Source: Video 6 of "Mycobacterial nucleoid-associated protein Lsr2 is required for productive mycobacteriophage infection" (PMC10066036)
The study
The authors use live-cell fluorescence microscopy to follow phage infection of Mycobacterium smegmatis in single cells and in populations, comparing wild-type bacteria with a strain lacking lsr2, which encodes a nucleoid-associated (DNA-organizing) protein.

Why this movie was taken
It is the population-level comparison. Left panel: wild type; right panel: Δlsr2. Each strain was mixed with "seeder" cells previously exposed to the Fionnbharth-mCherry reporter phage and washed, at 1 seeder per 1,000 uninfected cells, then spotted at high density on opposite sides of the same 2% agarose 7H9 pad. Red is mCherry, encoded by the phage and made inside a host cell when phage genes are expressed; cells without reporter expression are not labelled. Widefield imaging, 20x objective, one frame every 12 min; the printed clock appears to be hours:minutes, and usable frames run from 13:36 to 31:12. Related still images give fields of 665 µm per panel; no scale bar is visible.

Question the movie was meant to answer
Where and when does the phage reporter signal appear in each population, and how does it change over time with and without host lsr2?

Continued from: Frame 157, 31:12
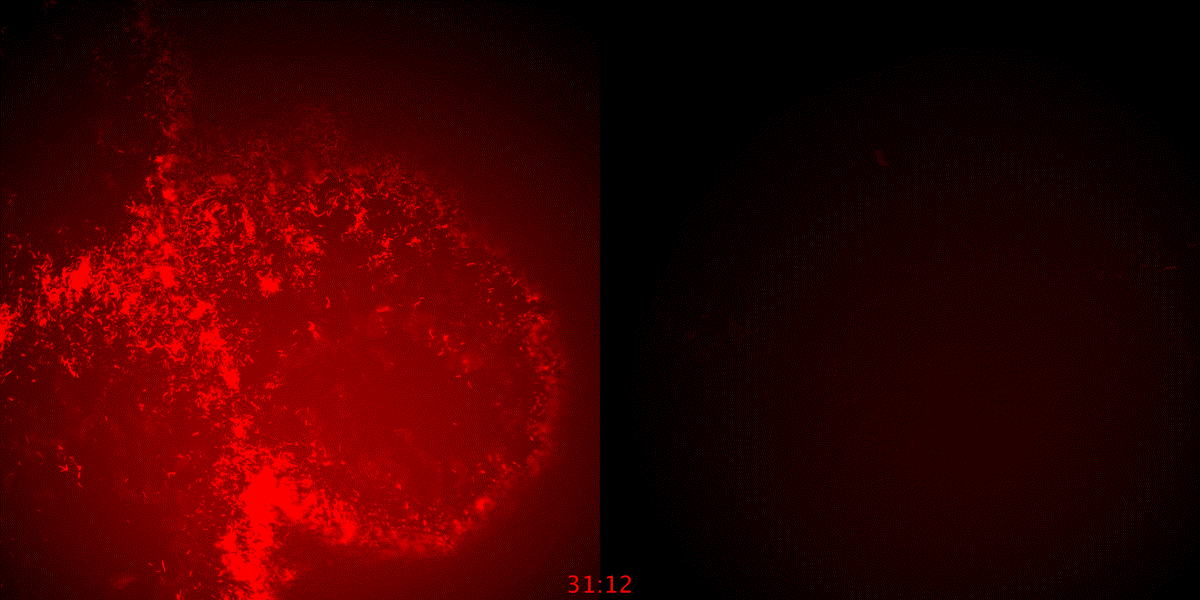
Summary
Fionnbharth-mCherry spreads by repeated cycles: phage injects DNA, the host expresses phage genes and assembles virions, then lysis infects neighbours. mCherry marks only the expression stage. Both strains show this early: lone expressers vanish and groups light in their place about two hours later, so by 13:36 each has separate foci. In wild type, neighbours switch on phage genes as older hosts go dark, probably by lysis, so by 18:00 the central focus is an irregular ring. Expression then weakens across the lawn: rods are about half as bright by 22:24, and the upper focus nearly disappears around 20:12 before recovering. The central ring surrounds a broad area of spent hosts by 24:36. Fronts from the corner and central foci meet by 28:36, and a belt of expressing cells links all three foci by 30:48, persisting at 31:12. In Δlsr2, infection also passes between cells, and the lower focus widens until about 18:00, but each round is sparse and nearly all cells are dark by 21:12. Faint expression returns from about 26:00, including part of a ring around an old focus and a second band after 29:24. Smooth haze rises in both panels, much more in wild type, so I rely on resolved cells.

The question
In wild type, reporter expression starts in local foci and moves outward as rims that leave mostly dark interiors, then merge (18:00, 24:36, 28:36, 31:12). In Δlsr2, expression starts in weaker, scattered foci (13:36), makes a last sparse ring by 18:00, is almost undetectable at 24:36, and returns only as faint, scattered cells at 28:36 and 31:12. The movie answers where and when clearly for these two fields. It answers the role of Lsr2 only partly: Lsr2 appears to support productive spread, but not to be required for phage gene expression or for all transmission. With one field per strain and no view of phage DNA, adsorption, lysis or lawn density, the failing step and seeding differences remain unresolved.

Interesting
The wild-type front advances unequally. The central ring's upper rim moves roughly 90 µm between 24:36 and 28:36, while its right edge moves only about 20 µm, then about 25 µm more by 31:12. Host density or physiology may set its speed. I am confident of the asymmetry, not the cause; phase imaging plus a growth reporter on lawns of controlled density would test it.

Wild-type expression dims across all foci between about 18:00 and 22:24, just as Δlsr2 goes dark, and the upper rim moves only about 6 µm per hour. A crowded lawn short of oxygen or nutrients could slow infection in both strains and push weak Δlsr2 infections below detection. Confidence in the dip is good, in the cause low; lawns with controlled oxygen and more sensitive imaging would help.

Isolated rods stay bright for about two to three hours in both strains, so a long stall does not explain most Δlsr2 infections here. In the companion microfluidic movie (Supplementary Video 3), however, a few Δlsr2 cells stay bright to 24:00 while neighbours keep growing. Confidence is moderate; one-step growth curves and a death dye would separate stalled infections from low bursts, and sequencing phage from the late Δlsr2 foci would test for mutants.

